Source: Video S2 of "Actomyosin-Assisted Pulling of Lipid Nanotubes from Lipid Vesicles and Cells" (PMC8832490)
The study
The authors build a cell-free motility assay from purified rabbit skeletal muscle proteins. A surface is coated with heavy meromyosin (HMM), a truncated, soluble myosin II that keeps its motor activity. Given ATP, it moves prepolymerized actin filaments over the surface. The assay is later combined with lipid vesicles and cells; the text describes neither for this movie.

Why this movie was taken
It is part of the basic description of the assay. In this version a high concentration (24 µM) of unlabeled F-actin is added; a companion movie shows filaments at low concentration (0.5 to 20 nM). Only rhodamine-labeled actin is visible (orange-yellow, confocal, 561 nm excitation); the unlabeled filaments and HMM are not seen. Single panel. The movie opens with a title card; a clock in seconds is printed at top left and reads 39 s in the last frame. Scale bar 10 µm. The frame interval and the temperature of this recording are not stated in the text available.

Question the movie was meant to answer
How are the labeled actin filaments arranged, and how do they move over the HMM surface, when much unlabeled F-actin is present?

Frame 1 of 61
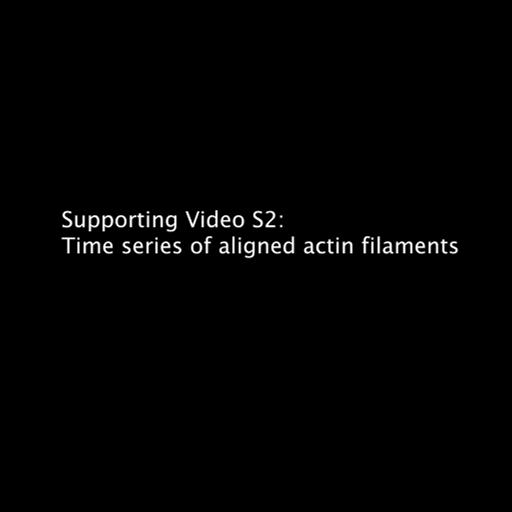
The system is the actomyosin motor of skeletal muscle, reduced to its two essential proteins. HMM keeps the two heads of myosin II but lacks most of the tail, so it cannot build thick filaments and instead sits on the surface as a carpet of separate motors. Each head binds ATP, lets go of actin, hydrolyses the ATP, rebinds and swings its lever arm as phosphate leaves. Because actin filaments are polar, heads pointing in any direction push a filament the same way, with its pointed end leading. In similar assays, sparse filaments glide at several micrometres per second along wandering paths, steered by thermal bending of the free leading tip.

Here 24 µM unlabeled F-actin crowds the surface, and the rhodamine-labeled filaments act as tracers within it. The experiment asks whether crowding makes neighbours steer one another into a common axis. In other high-density assays, collisions and steric exclusion do produce such order, which may be polar (one direction) or nematic (both directions along one axis).

This frame is only the title card, so no filament is visible yet. Its words "aligned actin filaments" state the authors' description; alignment, direction and speed all remain to be seen.

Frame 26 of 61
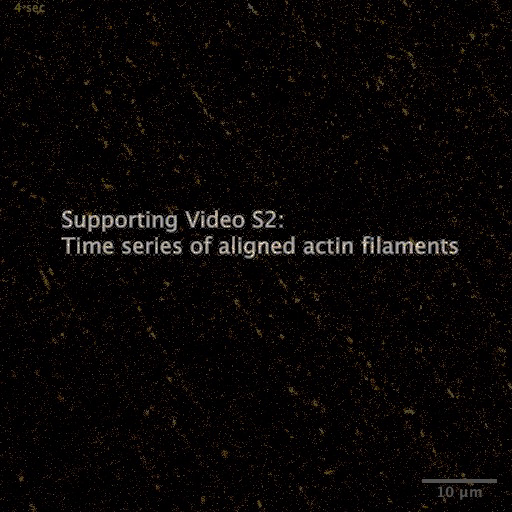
The actin layer is already ordered at the first visible moment, 4 s on the clock. Most rhodamine-labeled filaments long enough to show a direction lie near one shared oblique axis, and they do so across a field nearly 70 µm wide. The tracers are short, about 1 to 4 µm, and well separated, so they are not aligning by touching one another. The unlabeled filaments packed between them probably hold them parallel, because a gliding tip that bends off-axis would meet a neighbour and be turned back.

The order arose before this frame, so the movie does not show how it formed. HMM-driven collisions are one explanation; crowding alone, or shear as the solution was introduced, could also have set the axis. Some labeled spots are too short or faint, in a frame still fading in from the title, to give an angle. One still image shows an axis but neither movement nor polarity, so polar and nematic order remain equally possible.

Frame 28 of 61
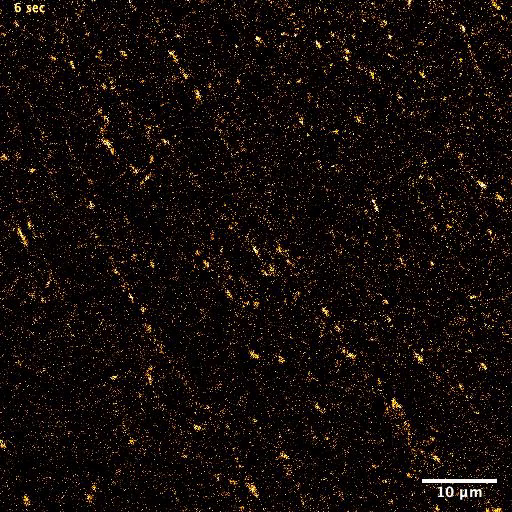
The HMM heads are actively driving the aligned filaments, and every moving tracer I can follow through this interval glides the same way along the shared axis. A side-by-side pair of filaments, several single tracers and a few files of them each advance lengthwise about 3 to 3.5 µm per clock second, in the range expected for muscle HMM with ATP. The pair stays parallel as it travels, as expected if crowded neighbours suppress sideways wandering.

Not all the labeled actin moves: at least three compact spots hold their places while tracers glide by. They are probably short filaments held by inactive heads, a known fault of HMM preparations [PMC6494787], though labeled aggregates would look the same. Their fixed positions rule out stage drift as the source of the motion. Bulk flow of unbound filaments is a weaker explanation, because the movement runs along each filament's own length.

Because motion is led by the pointed end, a common direction implies that these filaments share polarity, favouring polar over nematic order at least locally. Too few tracers are traceable to exclude opposing ones, and a few short segments lie off-axis, so the order is incomplete. How one direction came to win is not shown.

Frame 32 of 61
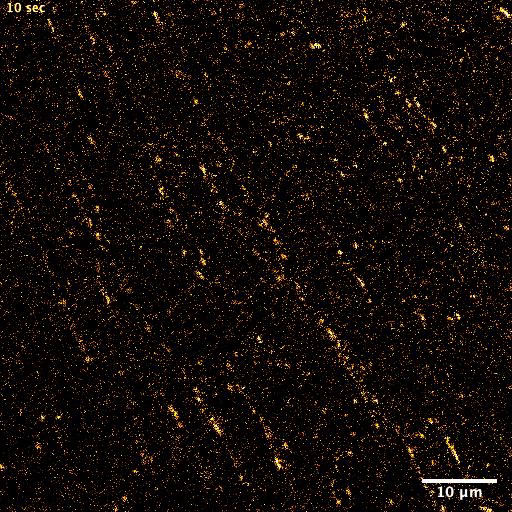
The HMM carpet keeps the crowded filaments gliding steadily and along nearly straight paths, so the order persists while the actin within it moves. One bright tracer travels about 12.5 µm in 4 s, near 3 µm/s, and its heading changes by only a few degrees. A neighbour beside it runs almost parallel at a similar speed. I see neither pausing nor reversal in these two, so neither ATP supply nor jamming appears to limit them yet.

In sparse assays, a free leading tip often turns tens of degrees over such a distance. This straightness therefore supports the earlier idea that unlabeled neighbours correct the tip's thermal bending. Dimmer actin trails behind the bright tracer along the same line; it may be several filaments sharing a lane, or weakly labeled stretches of one filament.

Filaments toward the opposite side still follow a steeper heading in the same general sense, which favours gradual bending of the shared axis over rigid drift. No opposing traffic is clearly traceable, so polar order remains the better reading.

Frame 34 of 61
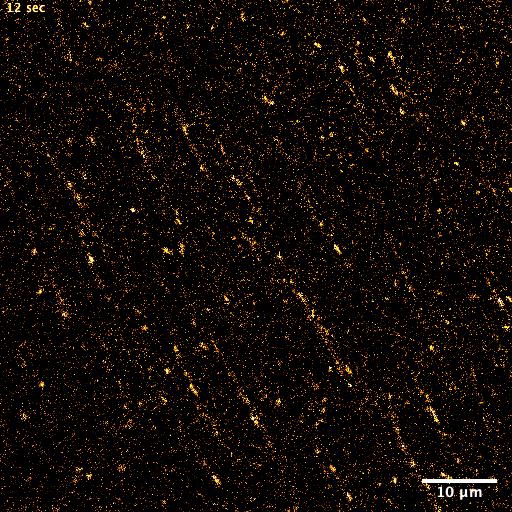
The HMM heads keep driving the whole aligned layer one way, which strengthens the polar reading. About eight tracers spread across the field, including short spots with no readable angle of their own, all advance in the same general direction. Each covers roughly 5 to 6.5 µm in 2 s, or 2.5 to 3.3 µm/s. None visibly stalls, reverses or moves against the others, although fainter opposing filaments could escape detection.

Headings still differ by about 10 to 15° from one side of the field to the other, as expected if filaments follow a gently bending local axis.

A long, slightly curved streak of labeled actin, about 13 µm, advances lengthwise with little change in extent, its front leaning further sideways than its rear. It could be one patchily labeled filament or several in file. Shared speed explains how such a file could stay together, and crowded unlabeled neighbours are probably what holds it to a narrow path.

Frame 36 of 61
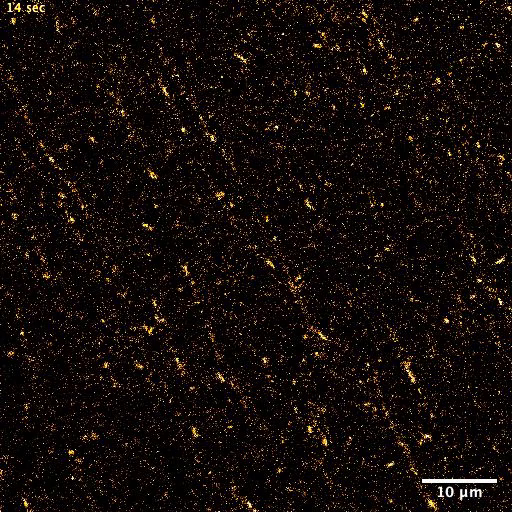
The HMM heads keep the layer gliding one way without slowing. Five well-separated tracers each cover roughly 6.5 to 7 µm in 2 s, about 3.2 to 3.6 µm/s, with headings within about 12° of one another. That is slightly above my earlier range, but within what I can measure on such dim, short filaments, so I would not call it acceleration. I see no opposing tracer.

The long streak is what changes. It bends into a stepped shape near its rear, then breaks up into bright pieces with dim gaps, and the rearmost piece lies more sideways than the streak did. This favours several filaments travelling in file over one filament, with small differences in speed or heading pulling the file apart. Severing of a buckled filament by the motors, or stretches lifting out of the confocal plane, could look the same in such a noisy signal.

A second file lies along a gentle curve yet keeps advancing, so the lanes can bend locally while the common direction survives.

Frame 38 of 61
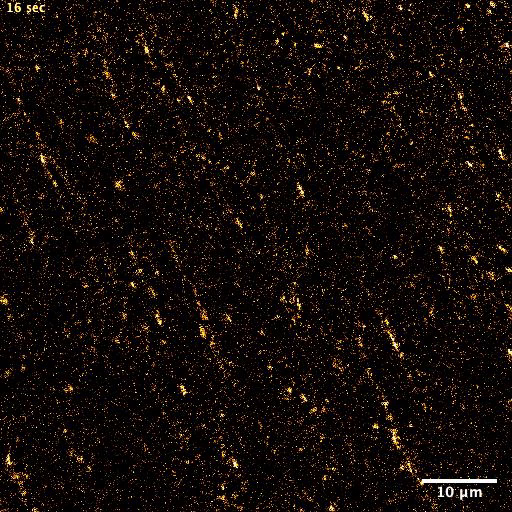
The HMM heads still drive the layer one way at an unchanged pace. Three isolated tracers cover about 5 to 6.7 µm in 2 s, or 2.6 to 3.3 µm/s, and I can follow no opposing filament. Their headings differ by about 25°, but that reflects scatter between individual filaments more than differences between regions, whose average headings agree within about 15°.

The shared heading itself has changed: averaged over the tracers, it has swung roughly 10° since 6 s. At least four compact labeled spots keep their places for the full 2 s, some of them since about 6 s, so neither stage drift nor stage rotation explains the swing; the flow of filaments is turning. The spots are probably stuck to the surface, perhaps by inactive heads that hold actin without releasing it.

In the lower file, a piece lies nearly crosswise at 15 s, but by 16 s the file is again drawn out along the axis. Neighbours may have turned it back into the lane, though its identity is uncertain. The remains of the broken streak stay scattered and do not rejoin.

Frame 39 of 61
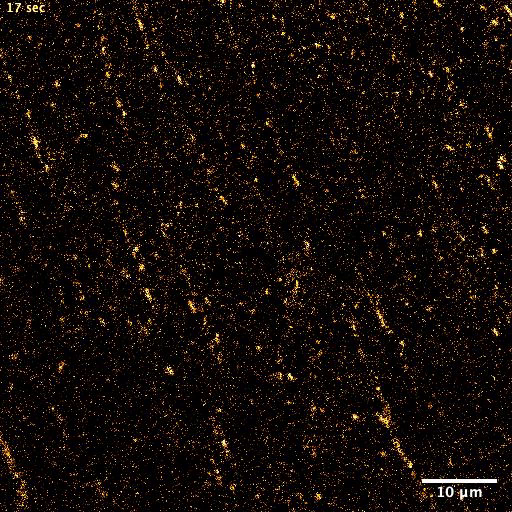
The HMM heads keep the layer gliding one way at an unchanged pace. In 1 s, most tracers I can match advance about 2.5 to 3.7 µm, with headings spread over some 20° and no clear opposing filament. One short tracer in the middle of the layer advances only about 1.5 µm, perhaps held back briefly by heads slow to release, though noise makes its ends uncertain. A compact spot that barely moves is probably stuck to the surface.

Two neighbouring spots that together form a crosswise row both advance along the common axis. A single filament lying crosswise should be driven along its own length, so these are more likely separate short filaments in adjacent lanes. My earlier crosswise pieces may likewise have been such groupings rather than filaments turned out of line.

In the lower file, the bright piece moves on about 3 µm but becomes broader and kinked while more actin follows in its track. Bunching, local buckling or a neighbour merging could each explain this.

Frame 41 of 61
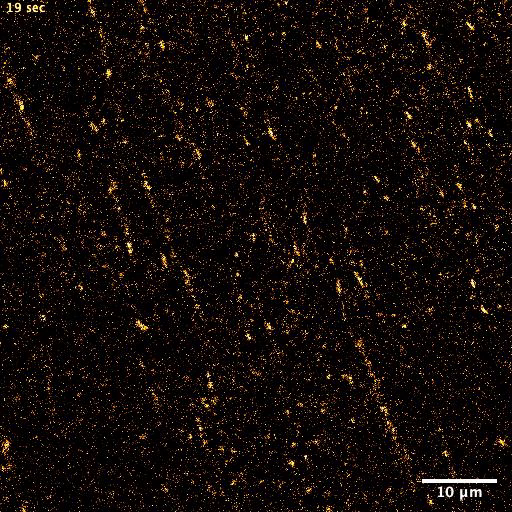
The HMM heads still drive the layer one way at a steady pace. Well-isolated tracers cover about 6.5 to 7.5 µm in 2 s, or 3.3 to 3.7 µm/s, and I can follow no opposing filament.

The two spots that formed a crosswise row both advance, but the gap between them widens from about 1.6 to 3 µm, which supports reading them as separate short filaments.

The kinked clump in the lower file also resolves: a short piece appears to veer out of it at roughly 20° to the file, while the remaining labeled actin continues along the lane. A neighbour briefly overlapping the file now explains the kink better than buckling, although breakage remains possible.

Headings vary more than I allowed earlier. Most tracers agree within about 15°, but a pair near the middle runs some 30° off that common heading and looks slower. Crowding therefore probably biases direction without locking each filament into its lane; neighbours may yield or be crossed.

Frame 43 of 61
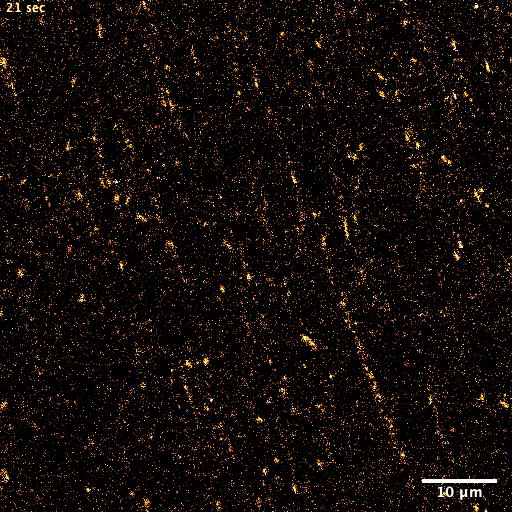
The HMM heads still push the layer one way at about 3 to 3.7 µm/s, but one labeled filament now shows that crowding does not confine all the actin to a common lane. It is the short, bright piece that veered out of the lower file. It lies 25 to 30° off the main heading and glides along its own length at about 3.5 µm/s for the full 2 s, without being turned back. The heads therefore drive it along its own polarity, and unlabeled neighbours probably yield or are crossed.

The two spots from the earlier crosswise row keep separating, from about 3 to 4 µm, which again fits independent filaments on slightly different headings.

On the long file, the front advances about 3 µm/s while labeled actin still occupies the rear of the track, so the file lengthens. Following filaments entering the same lane explain this better than one filament stretching.

Several compact spots stay put throughout, probably stuck to the surface. I can follow no opposing filament.

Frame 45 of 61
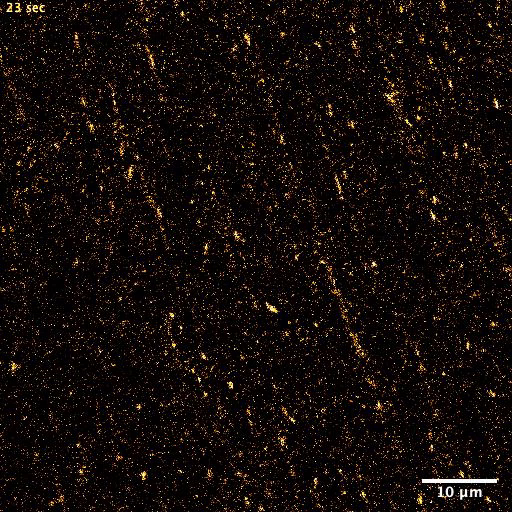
The HMM heads keep the layer gliding one way at an unchanged pace, but the shared heading is looser than I had described. The bright off-axis filament travels another 6.5 µm or so in 2 s, still along its own length and still not turned into the main direction. A second short filament, some 30 µm away, appears to do the same at about 3.5 µm/s. Between them, the side-by-side pair stays together at about 2.8 µm/s on a heading 35 to 40° different. The order is therefore still polar, with a broad spread of angles; crowding probably biases filaments toward the axis more than it confines them.

The long file no longer lengthens. Its rear piece now advances about 7 µm and its front nearly 6 µm, while a gap opens behind the bright leading stretch. This again fits separate filaments sharing a lane, with small speed differences changing their spacing, although uneven labeling could hide connections. I can follow no opposing filament.

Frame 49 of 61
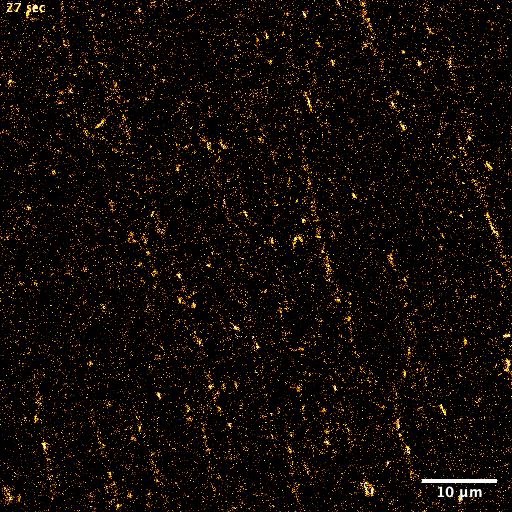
The HMM heads keep the layer flowing one way, and more labeled actin now travels in long, gently curving files. The side-by-side pair stays parallel for another 4 s at about 3.3 µm/s, and an isolated tracer holds its heading at nearly 3 µm/s. Bright actin in the long file advances some 11 µm while the labeled lane grows to roughly 30 µm, again suggesting successive filaments following similar paths.

The bright off-axis filament seems to lose its course, but its identity is no longer secure. At 24 s it appears as two spots. By 25 s a compact spot lies ahead and goes on with the flow at about 3 µm/s, while a bright piece lies nearly crosswise beside it, drifts across the common direction and curls into a small hook by 27 s. Either the filament's leading tip met neighbours or slow-releasing heads while motors behind kept pushing, or a second short filament had overlapped it and the two have parted.

A second bright piece, apparently from the left-hand file, ends nearly crosswise and advances only about 1 µm in the last second.

Local disorder therefore persists inside polar flow. I can follow no opposing stream.

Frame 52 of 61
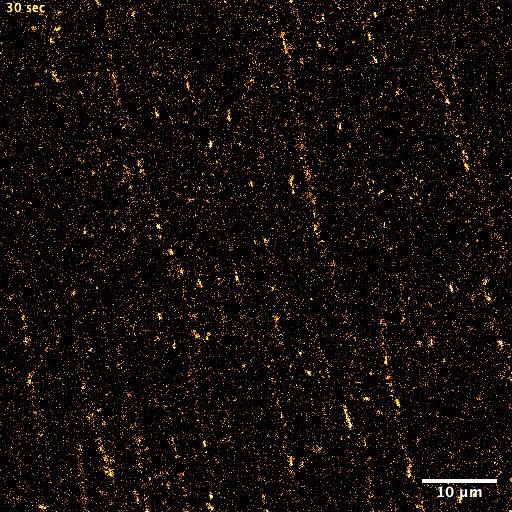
Bent filaments in the HMM-driven layer now straighten and come back toward the shared axis while they keep gliding. A compact, folded piece near the lower edge of the field travels about 9.5 µm in 3 s, or 3.2 µm/s. It opens to an angular bend by 29 s, then lies nearly straight along the flow at 30 s. Heads probably drew its leading end forward as the filament's own stiffness unbent it, and crowded neighbours may have guided where it settled. Overlapping filaments separating remain an alternative.

The hooked piece recovers too: it is drawn out along the common direction and speeds up from roughly 2 to about 3 µm/s, so its disruption was temporary. The crosswise piece seen at 27 s probably also rejoins the flow, though its orientation changes along the way and its identity is less certain.

The axis they return to is itself turning: the average heading of the tracers has swung a little over 20° since 6 s, in one sense and at just under 1° per second. Aligned tracers continue at about 3 µm/s, with no clear opposing filament. Misalignment is thus corrected over seconds, but that crowding does the correcting is an inference, because the unlabeled actin is unseen.

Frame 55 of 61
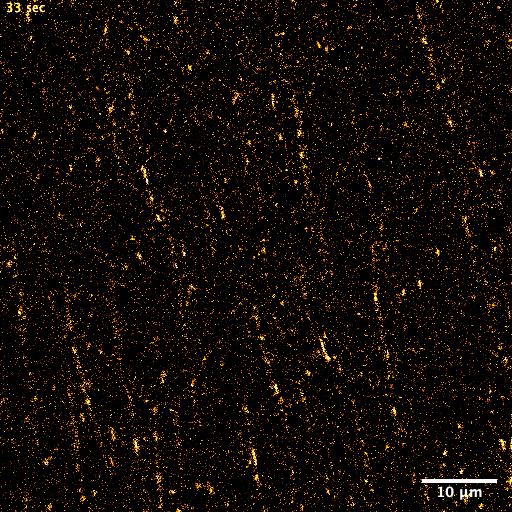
The HMM heads keep the layer gliding one way at about 3 µm/s, while the filament I described as straightened shows that its alignment is only provisional. Its centre advances almost 10 µm in 3 s, yet it looks compact at 31 s, swings to about 40° at 32 s (some 20° or more off the local flow), then lies close to the axis again at 33 s with its rear still bent aside. Its heading swings out and back as well. Probably the leading tip strayed, neighbours turned it back, and the rear followed the tip's curved track; a briefly overlapping filament could mimic this. My earlier note made its recovery sound too final.

The file beside it also kinks at its bright piece but keeps pace, at about 3.2 µm/s.

One compact spot stays fixed for all 3 s as these filaments pass within a few micrometres, so it is probably stuck to the surface. I can follow no opposing filament.

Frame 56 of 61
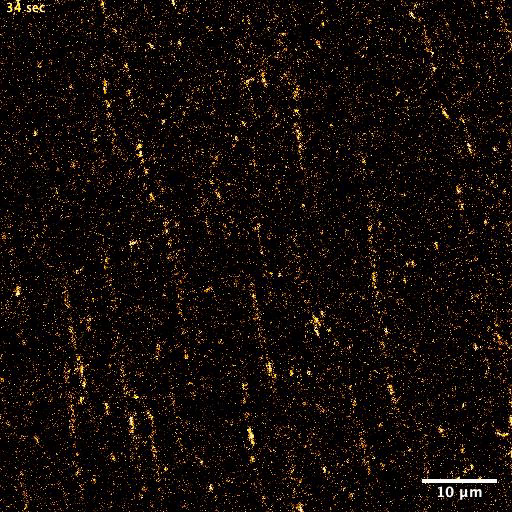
The HMM heads keep the layer gliding one way, and the bright filament that had returned to the axis changes shape again without losing pace. Its centre advances about 3.4 µm in 1 s on a heading within roughly 10° of its neighbours, yet it goes from a slim rod to a shorter, frayed patch. Bending or folding could do this, as could a second short filament arriving beside its front. Since progress along the flow is maintained, I doubt that it has jammed.

The file next to it does the opposite: its kinked bright piece falls back into line while advancing about 2.9 µm, leaving a smooth lane of some 12 µm. Motor pulling and the filaments' stiffness, with crowded neighbours at the sides, probably both contribute.

Other tracers cover about 2.8 to 3.6 µm. The compact spot near these filaments is dimmer but still fixed, while another spot passes beside it, which again supports surface sticking. I can follow no opposing filament.

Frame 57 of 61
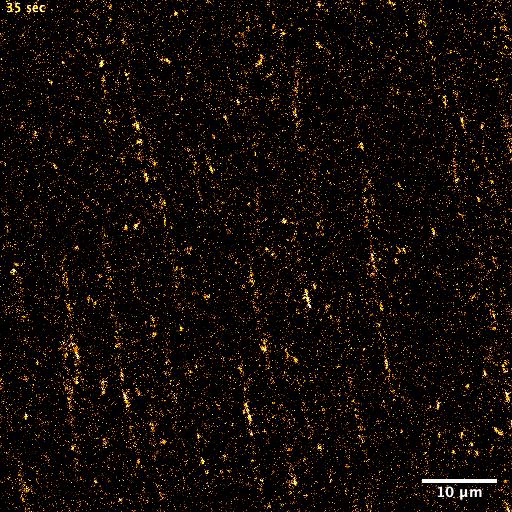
The HMM heads keep the layer gliding one way at about 3 to 3.8 µm in this second, and the bright filament that had looked frayed is a slim rod again. It advances about 3.7 µm on roughly its neighbours' heading, with a small separate spot beside its leading end. That spot travels with it, keeping nearly the offset it had a second earlier, so it is probably a short filament gliding alongside. This argues against lasting folding or breakage: a neighbour briefly overlapping the rod, or transient bending undone by motor pull and its own stiffness, would fit.

In the file next to it, a bright piece becomes more clumped yet still advances about 3 µm, while labeled actin further back in the field glides about 3.5 µm and stays drawn out along the flow. Local shape changes therefore cost little speed, as expected when many heads share the load.

Beside that file, no labeled spot remains where I had placed a fixed one; two spots lie about 2.5 µm downstream and closer together. A stuck filament may have released, or I misjudged which spot was fixed. I can follow no opposing filament.

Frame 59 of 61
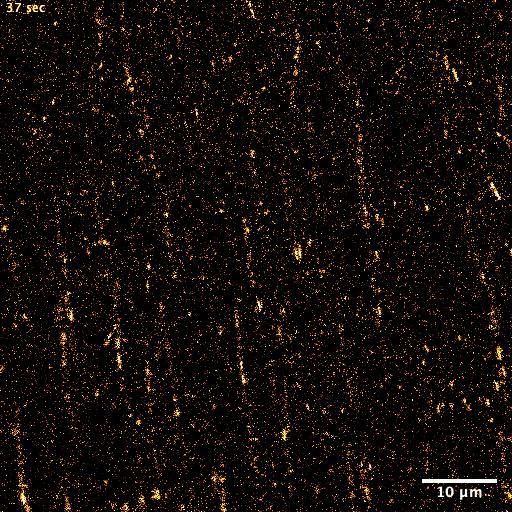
The HMM heads keep the layer gliding one way at roughly 2.5 to 4 µm/s, and one labeled filament now shows a likely encounter between neighbours. This short filament advances about 3 to 3.5 µm in each second beside the left-hand bright file, which moves about 2.7 µm/s. It first lies nearly along the flow, then by 37 s leans some 35° toward the file, its front end touching or overlapping the lane. Its tip probably strayed into its neighbour; whether it will be deflected, join or cross is not yet visible.

The slim bright rod shortens into a patch with two side-by-side parts and slows from about 3.5 to 2.8 µm/s. Two overlapping filaments separating, or bending against neighbours, could explain this. The clumped file beside it does the reverse, drawing out into a smooth lane of about 10 µm at an unchanged 3 µm/s.

A bright filament entering from the side glides lengthwise at about 3.6 µm/s, some 20° off the general heading. That is one filament's departure rather than a bend in the axis: average headings in different parts of the layer now agree within about 5°, closer than at the start. I can follow no opposing filament.

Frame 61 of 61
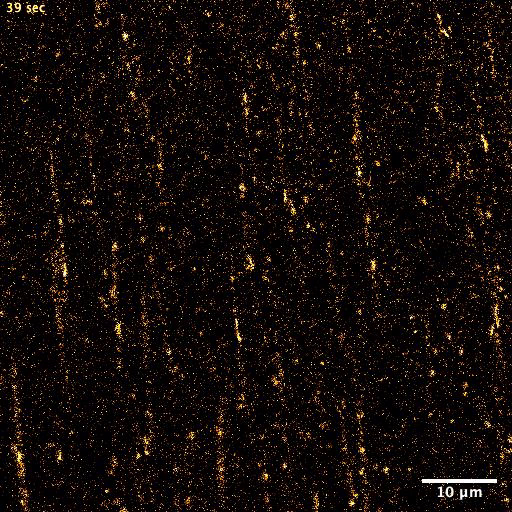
The HMM heads keep the layer gliding one way until the recording ends, at about 2.3 to 3.5 µm/s, with no sustained slowing that would suggest ATP depletion or jamming.

The bright filament that entered from the side kinks at 38 s, then straightens at 39 s closer to the shared axis, advancing 3 to 3.5 µm each second. Neighbours probably deflected its tip while motors pulled the rest into line. The two-part patch regains about 3.4 µm/s, and its parts become staggered along the flow, favouring two filaments slipping past each other over one folded filament. The leaning filament blends into the left-hand lane at 38 s; labeled actin remains along and beside it, with no clear crossing.

Overall, the tracers show dense polar flow whose shared direction has turned about 30° since 6 s, at just under 1° per second in every part of the field, while spots stuck to the surface stayed in place. Headings of individual filaments scatter by several degrees around that moving axis. I never followed an opposing filament. How the order arose, how one direction won, and what turns it stay unseen.

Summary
HMM heads fixed to the surface use ATP to push polar actin filaments pointed end first, with dense unlabeled filaments as the surroundings. The rhodamine-labeled tracers already share an axis at 4 s. From 6 s they glide one way along it at a mean of about 3.1 µm/s, without slowing up to 39 s. Local order stays imperfect: tracked headings scatter by about 5 to 7° around the mean. One filament glides 25 to 30° off-axis at 21–23 s; after that it may bend and rejoin the flow by 30 s, or may have been overlapped by another. Others lean or kink and recover between 31 and 39 s.

The shared direction turns steadily, from about 37° off the field's vertical at 6 s to about 8° at 39 s, at 0.9° per second throughout the field. Compact spots stuck to the surface keep their places, so neither stage drift nor stage rotation explains this. The layer behaves as a polar flow with a changing direction. In similar assays, order depends on collisions among many filaments, each weak on its own [PMC5489493]; here the unlabeled actin that would do this is unseen.

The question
The labeled filaments lie mostly parallel, as short single tracers and files, and glide lengthwise in one common direction. The movie answers this clearly for the visible tracers. Frame 26 shows the alignment, frames 28–34 the shared direction, frames 43–52 departures and recovery, and frame 61 persistence. Linking spots across frames gives a strong forward population near 3 µm/s, a smaller one that does not move, and no peak at the opposite speed.

The answer is partial for the whole layer. Tracers are few and noisy, so a small minority of opposing filaments could be missed. The low-concentration companion movie shows randomly oriented filaments, as expected if crowding aligns them. Many of those filaments hardly move, however, so it is not a clean control for gliding paths. This movie begins after order exists, so it cannot show that crowding caused the alignment or how one direction won.

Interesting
1. The shared axis turns by about 30° between 6 and 39 s. Different filaments are seen early and late, since they travel about 100 µm in that time, but individual tracers also turn in the same sense as they glide. A curved stream fixed in place would not change the heading at one spot, so the stream itself must shift or reorient. The paper's wider-field movie shows curved streams that move and change shape over minutes. I am sure of the turn, unsure of the cause. Imaging both scales together would link them.

2. Long labeled files, some over 20 µm at 39 s, are prominent late. Filaments may follow shared lanes, or labeled and unlabeled actin may have joined end to end. Confidence is moderate that files exist, low on the cause. Two-color filaments, with and without capping protein, would tell, imaged with brighter labeling.

3. Off-axis filaments glide for seconds before realigning. Alignment probably accumulates over many weak encounters. Confidence is moderate, because overlaps can mimic turning. Tracking turning rates across several unlabeled actin concentrations, and with methylcellulose to limit crossing, would test it.

